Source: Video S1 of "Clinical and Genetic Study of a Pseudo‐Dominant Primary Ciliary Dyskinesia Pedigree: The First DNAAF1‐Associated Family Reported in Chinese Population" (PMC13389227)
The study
The authors examine members of a non-consanguineous Chinese family, combining exome and Sanger sequencing, chest and abdominal imaging, nasal nitric oxide, electron microscopy of cilia and high-speed video of nasal cilia. The gene concerned is DNAAF1, which encodes a cytoplasmic protein needed to preassemble the dynein arms, the motors of motile cilia.

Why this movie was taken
It is one of five high-speed videos of nasal cilia from family members, including the proband's unaffected husband for comparison. This one is listed as individual III:1, the proband's elder son, aged 15, who carries two different DNAAF1 variants (c.1930A>T and c.1022_1023del). The image is greyscale, a single panel, with no fluorescent marker described. There is no printed label, clock or scale bar; the frame rate, magnification and pixel size are not given in the text. The link between this file and Video S1 rests on the XML caption, as nothing in the frames names the individual.

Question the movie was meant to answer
Do the nasal cilia of this individual move, and if so, with what beating pattern and extent?

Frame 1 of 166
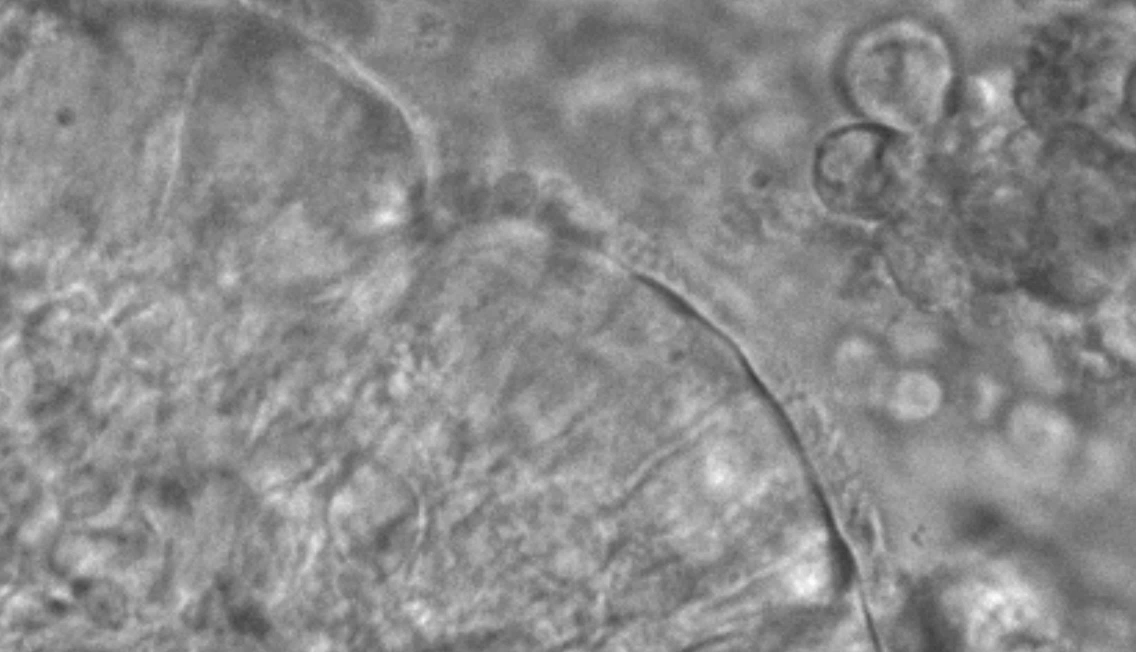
This is a strip of nasal lining from the brushed airway, its columnar cells packed side by side with their apical surfaces facing the fluid. The sharp, convex edge marks that apical border, and the faint lines running inward from it are probably lateral cell membranes. Loose rounded cells and vesicle-like bodies, likely shed during sampling, lie in the fluid beyond.

In healthy airway, each multiciliated cell carries a couple of hundred cilia. Outer and inner dynein arms slide neighbouring microtubule doublets past one another, and the axoneme turns that sliding into a fast power stroke and a slower recovery stroke, many times per second, which moves mucus. DNAAF1 acts earlier, in the cytoplasm, helping fold and assemble the dynein complexes before they enter the cilium. If both of this boy's variants impair it, his cilia could be built yet lack working motors. The movie tests that directly.

Here, a thin, patchy fringe stands just outside the border, clearest on its lower flank, where a few fine strands look like cilia; other stretches look nearly bare. So some cilia are probably present, though loss of cells or focus could explain the gaps. A single frame cannot say whether they beat.

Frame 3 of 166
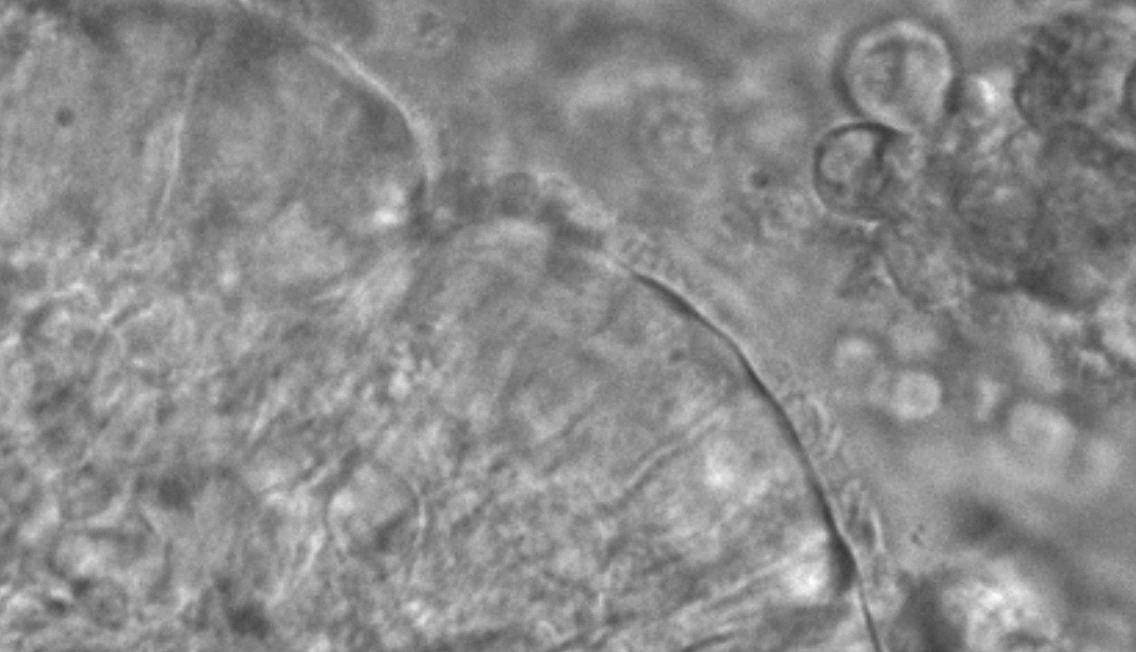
The cilia on the lower flank of the epithelium make no clear stroke over these two frame steps. The strands look crisper now, some of them curved, which supports reading them as cilia, but they stand in essentially the same places just outside the apical border. The sharpening is as likely to come from focus or video encoding as from bending. The apical membrane, the lateral cell borders and the shed cells also hold position, so neither tissue drift nor fluid flow is visible.

This stillness fits axonemes that lack working dynein arms, as expected if both DNAAF1 variants block motor preassembly: doublets that cannot slide cannot bend the cilium. It is weak evidence so far. Healthy Chinese children's nasal cilia beat about ten times per second (PMC7545929), but the frame rate here is unknown. In the husband's companion recording most cilia repeat their stroke about every five to six frames; if both files play at the same rate, two steps cover about a third of a healthy beat. A pause, or a slow or low-amplitude beat, therefore remains possible.

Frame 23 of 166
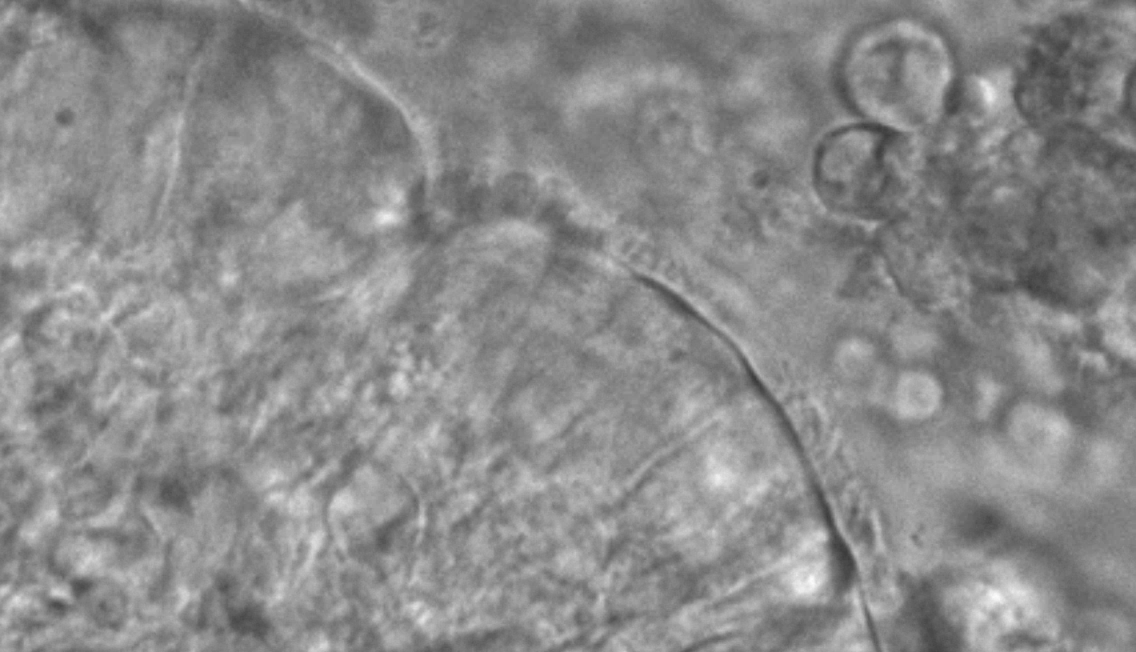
The cilia still show no beat across these twenty frames. The hooked and looped strands on the lower flank keep the same curvature and spacing from the apical membrane throughout, whereas an active axoneme would swing between a bent and an extended shape. The slight softening of the fringe by the end is no larger than a focus or encoding change.

The fluid gives separate support: the shed cells keep their places and the two-lobed particle just beyond the cilia is not carried along, so no current is apparent, though mucus could also hold them. Not everything is frozen, however. Inside one densely granular shed cell, perhaps an inflammatory cell, a bright granule gradually comes into view, so passive or live motion within a cell is being recorded while the cilia stay still.

This strengthens the case for immotility in these cells. The husband's cilia in the companion recording mostly repeat their stroke every five to six frames; at the same playback rate, twenty frames would span three to four healthy beats. The held curves are probably passive, in cilia built without enough working dynein. Sampling damage or cooling could also stop cilia.

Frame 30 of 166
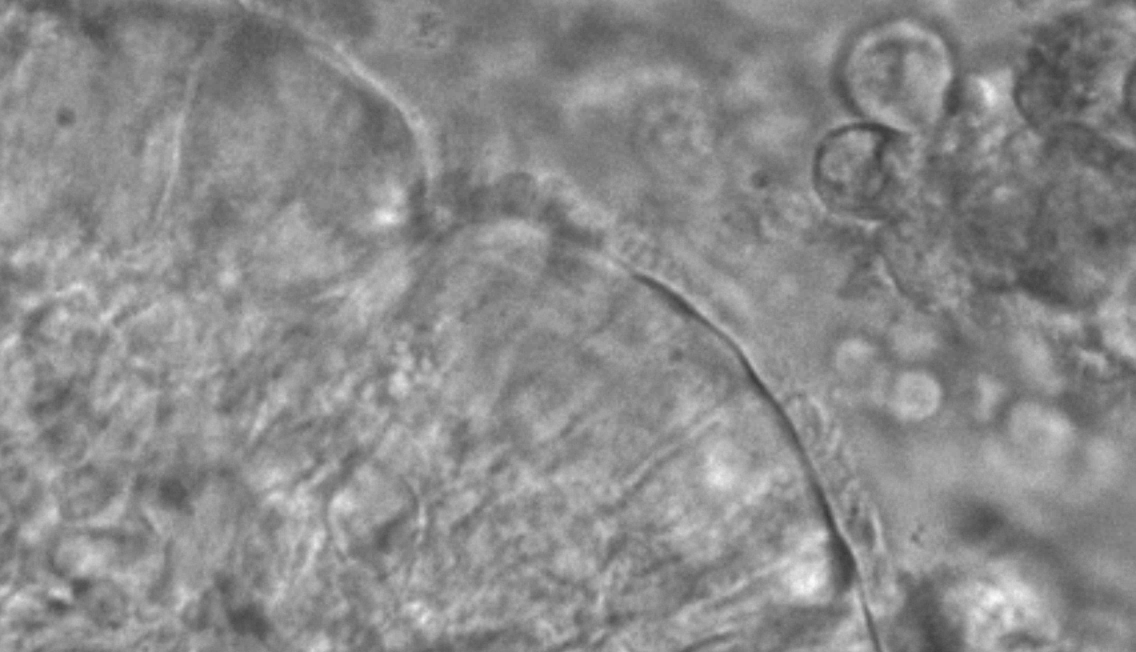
The cilia remain still. The looped strands on the lower flank keep their curvature and their place against the apical membrane at every step of this interval, with no swing out and back. That weakens one loophole in the earlier comparisons, where widely spaced frames could by chance have caught a beating cilium at the same point in its cycle; to stay hidden here, a beat would have to match the frame rate almost exactly, or be very slow or very small.

The shed cells and the fine particle beside the cilia also hold position, so no local flow shows. The small changes in crispness come and go, and look like focus or encoding.

This remains consistent with axonemes lacking enough assembled dynein arms to slide their doublets, but motility video cannot show whether the arms are missing; electron microscopy would be needed for that.

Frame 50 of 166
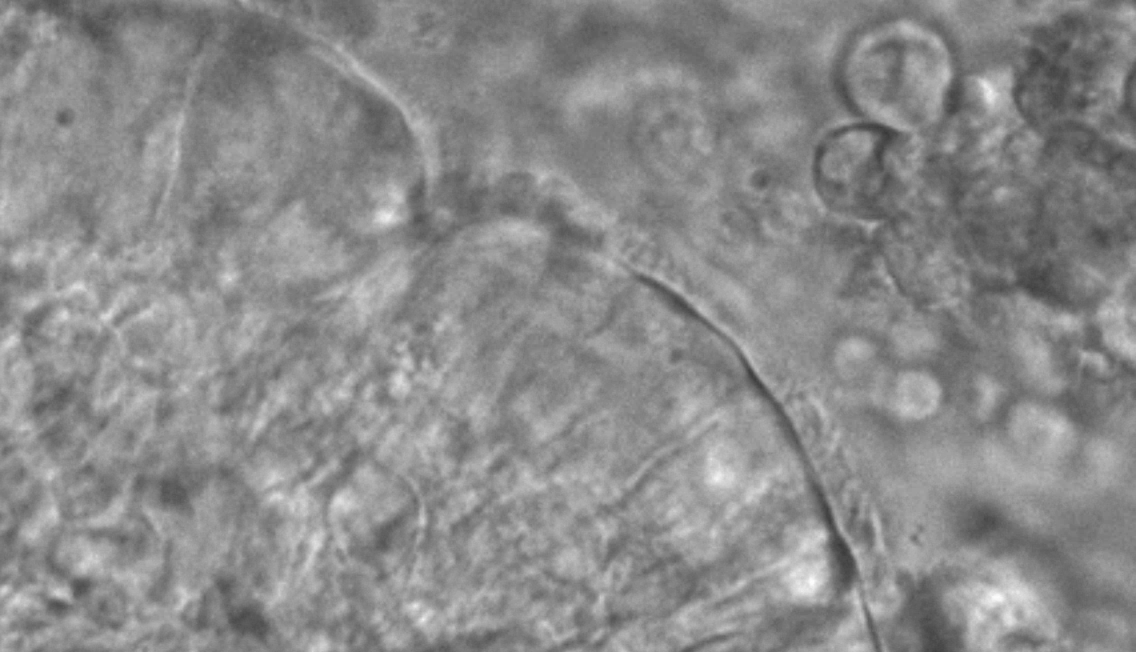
The cilia show no beat over another twenty frames: the curved strands on the lower flank keep their shape and their gap from the apical membrane. The comparisons are unevenly spaced, so a regular, wide stroke is unlikely to have been caught at the same phase every time, though a very slow or tiny movement could still be missed.

The cells add mechanical evidence. In the husband's companion recording, vigorous beating sways the whole strip and shakes a free body near its border. Here the small rounded bodies against the crown of the border, possibly apical blebs from sampling stress, do not rock, and the shed cells stay put. The granules inside the epithelium also stay in place, with only slight changes in texture that look like focus or encoding.

Too little assembled dynein would explain this lack of force. However, no cilium in view beats to show that these cells still have ATP, so damage or energy loss remains possible.

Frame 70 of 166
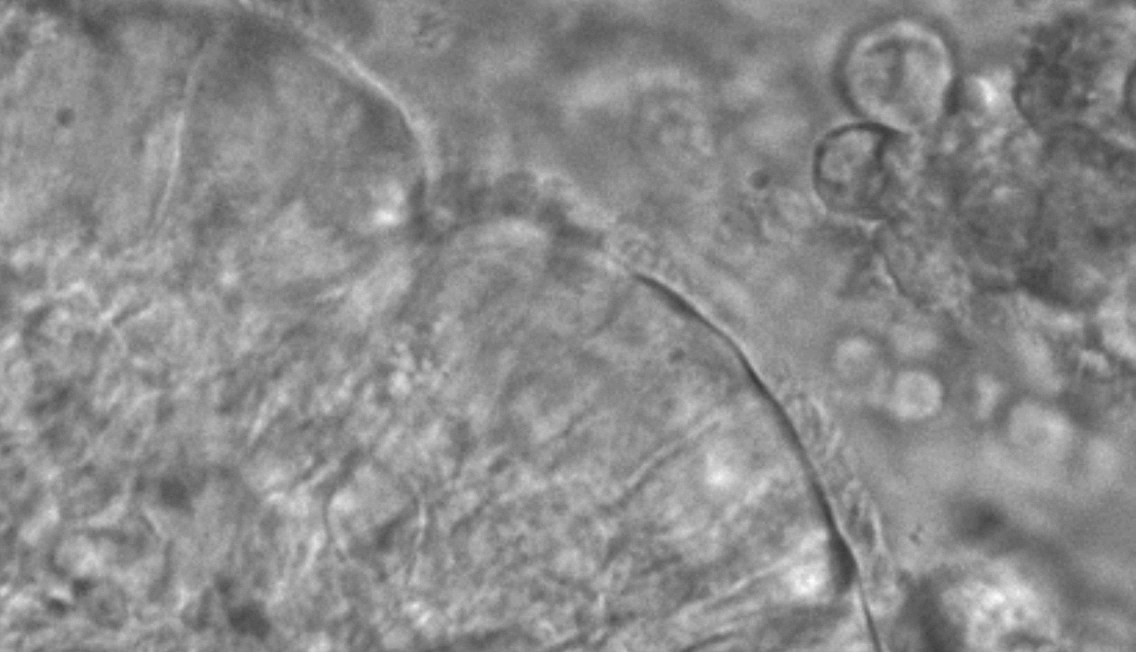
The probable cilia on the lower flank remain motionless: each strand keeps its shape and spacing at every step. Beside the bleb-like bodies at the crown lies a second patch of material that is beaded rather than strand-like. It keeps its pattern too, but it could be cilia seen at a slant, small blebs or mucus, so it adds little to the case. The argument for an inherited loss of DNAAF1 function therefore rests on the lower flank, and brushing or cooling could still affect the whole strip.

A small dark particle in the fluid beyond the crown does not move, so no current is seen reaching it, and it shows no obvious Brownian jitter; it may be held in mucus. The two-lobed particle beyond the lower strands behaves differently: it stays in the same spot but trembles slightly, with no direction or rhythm. That fits weak thermal jostling and not a stroke sweeping past. The cilia's own fixed shape is the stronger evidence.

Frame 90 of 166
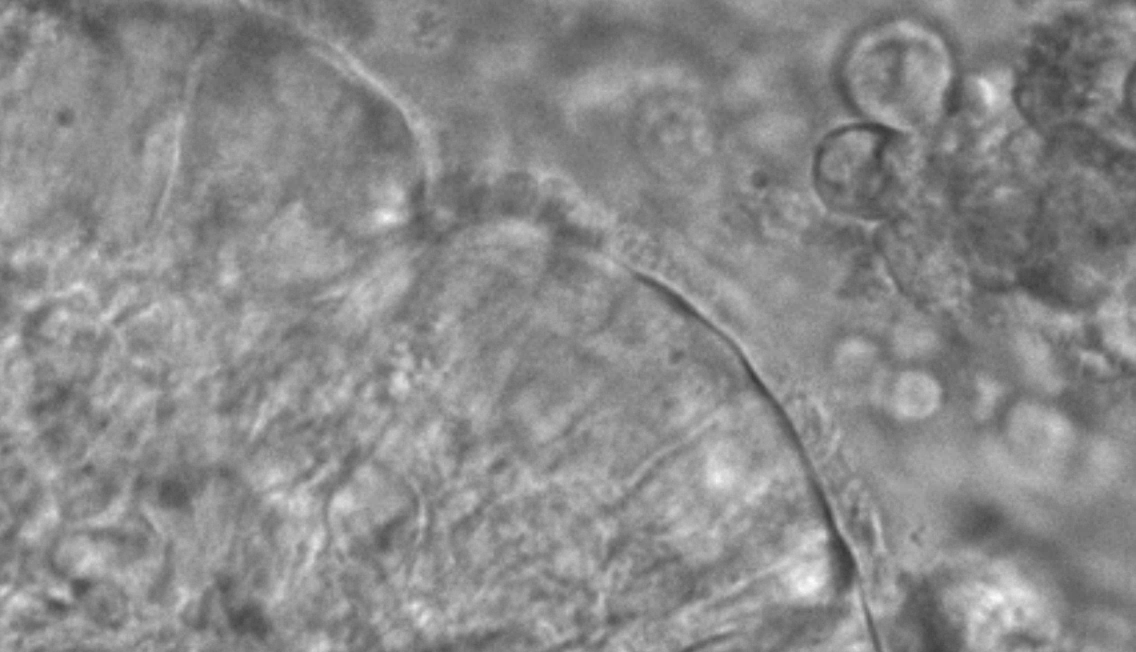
The cilia stay motionless past the midpoint of the recording: on the lower flank, each looped strand keeps its curve and its gap from the apical membrane, and the beaded material at the crown also holds still. The shed cells keep their places, and the two-lobed particle beyond the strands only trembles slightly without being carried along.

The absence of even feeble movement is informative up to a point. In other forms of PCD, faults in the inner arms tend to leave a stiff beat of reduced amplitude, whereas outer-arm defects can leave slow flickering or virtually immotile cilia (PMC3562218). No residual stiff or flickering movement is visible here, so the stillness fits a severe shortage of working dynein, but it cannot show whether outer arms alone or both rows are missing. Loss of DNAAF1 could reduce both, because it helps preassemble dynein complexes for both rows. A flicker too small for this focus, or cilia stopped by sampling, remains possible.

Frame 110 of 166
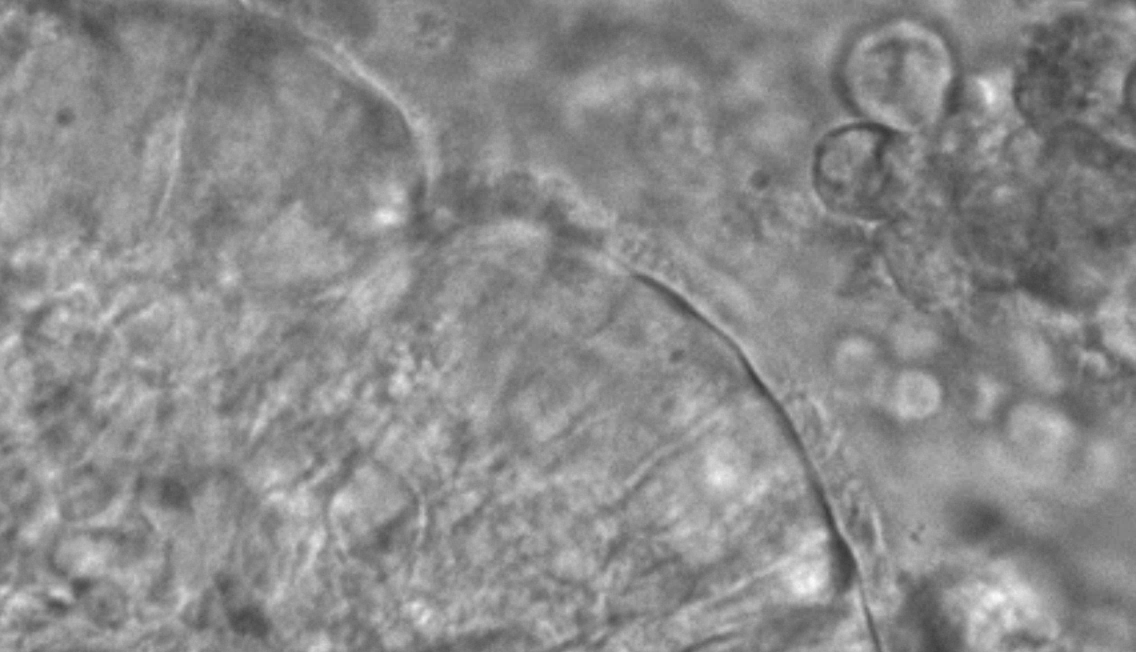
The cilia still do not beat: the hooked strands on the lower flank keep their shape and position at every step, as does the beaded material near the crown, and only crispness flickers. Nothing intermittent, such as an occasional twitch, has appeared this far into the recording. The two-lobed particle in the fluid shifts by a small fraction of its length, an irregular wander and not a push.

Between the lower strands and the crown, the apical membrane has few resolvable cilia, with only faint, blurred bands lying just outside it. These could be cilia or mucus out of focus. If cilia really are sparse there, motor loss alone would not readily explain it, because building cilia depends on intraflagellar transport rather than on axonemal dynein, although DNAAF1 also binds the transport protein IFT88 (PMC5886296). Shedding during sampling, chronic airway inflammation or non-ciliated cells are other possibilities.

The genotype fits the stillness. A two-base deletion such as c.1022_1023del would normally shift the reading frame and probably leave that allele without useful protein. If the two variants lie on opposite copies of the gene, motility would depend on what the c.1930A>T allele can still make. In the probable cilia visible here, that seems too little for a detectable stroke, although sampling injury remains possible.

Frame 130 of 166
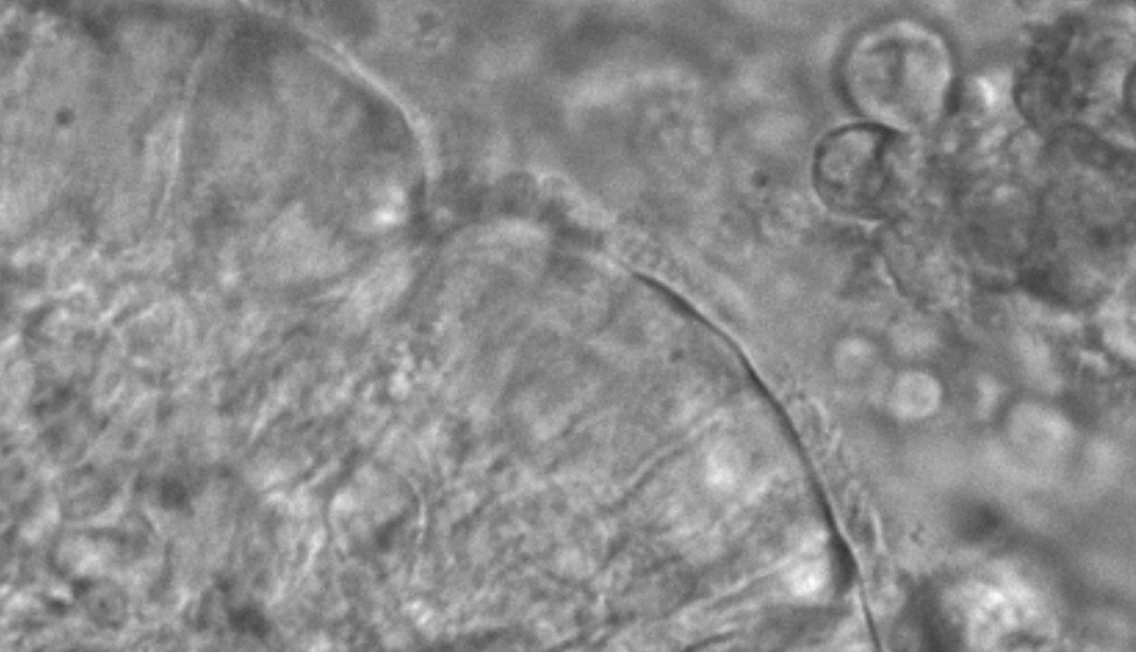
The cilia show no stroke in this interval either. The hooked strands on the lower flank keep their curvature and their gap from the apical membrane, and the shed cells stay in place. The two-lobed particle beyond the strands wanders slightly but is not swept along. The slight differences in strand crispness come and go without direction, so they are not bending.

If these cilia are equally still in the body, this epithelium could not sweep mucus along, leaving clearance to coughing, sneezing and nose blowing. Missing dynein arms remain the likely cause, given the genotype. In the companion recording of the husband, the ciliary fringe beats strongly enough to sway the whole strip. If his sample was handled the same way, that makes a general fault of sampling or temperature less likely, but it cannot exclude damage to this particular strip.

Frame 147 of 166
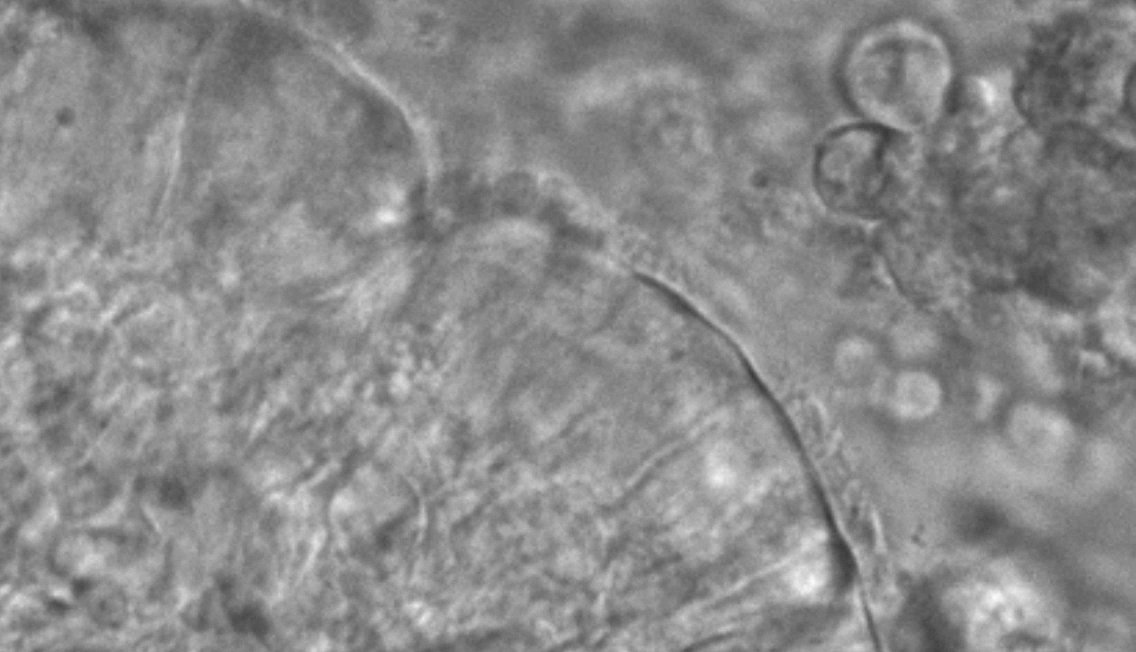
The cilia stay immotile: the curved strands on the lower flank keep their bend and their gap from the apical membrane throughout, and the beaded material near the crown and the shed cells hold position. The fluid just beyond the outermost strand is less fixed. Faint shading between that strand and the two-lobed particle changes gradually, brightening at the strand's outer edge and darkening beside the particle. This is slow and does not swing back and forth, so it is more likely out-of-focus material shifting in the fluid than a ciliary stroke.

The held curves alone cannot reveal why the cilia stopped. Dynein needs ATP to let go of the neighbouring doublet, so in other cilia and sperm, ATP loss can lock the motors in rigor and freeze a bend. Axonemes lacking dynein arms would instead be passive, probably more easily bent by flow, but no current here tests that. Given the genotype, missing motors remain the likelier explanation.

The faint, blurred bands outside the neighbouring stretch of membrane show no stroke either.

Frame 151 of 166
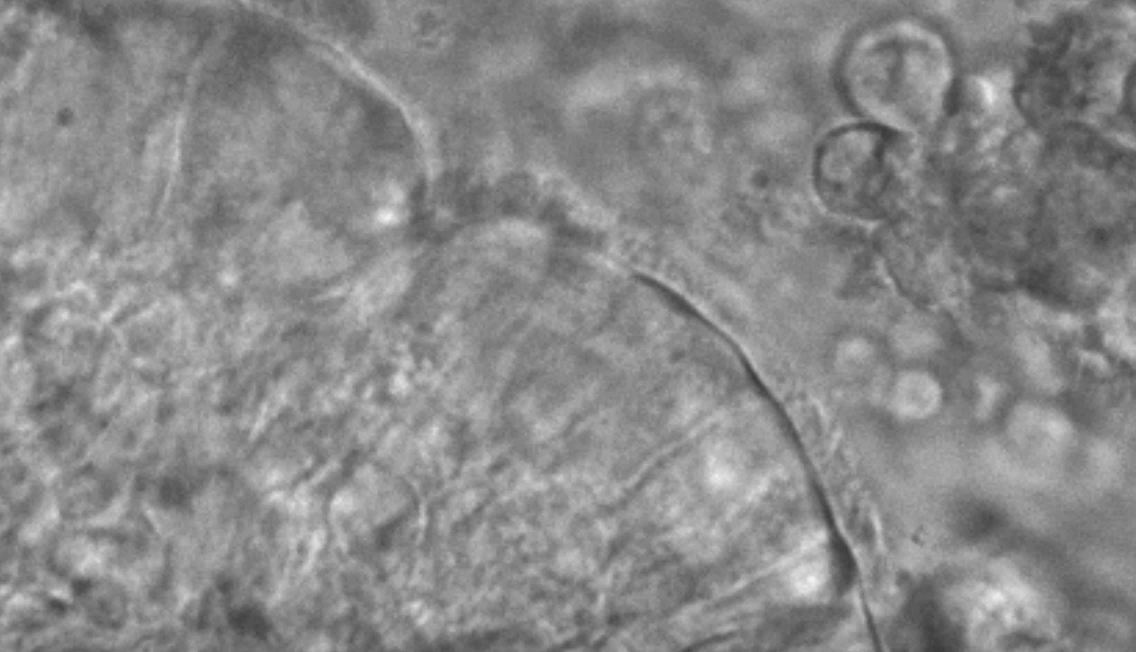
The cilia do not visibly change, but only the first step here adds biological time. After frame 148 the recording repeats the same picture, so the fixed bend of the hooked strands and the unmoved two-lobed particle in frames 149–151 say nothing about beating. The shading that starts along the lower edge crosses tissue and fluid alike and belongs to the video display, not to the epithelium.

The case for immotility therefore rests on frames 1–148. Across them the strands' outlines also help with one remaining loophole. A cilium beating in step with the camera could look frozen, yet its fast-moving tip would probably smear unless the exposure was very short. These strands stayed distinct, which makes a hidden fast beat less likely. A very slow or very small movement is still not excluded. Absent dynein arms remain the likely cause given the genotype, but nothing here separates that from cilia stopped by sampling.

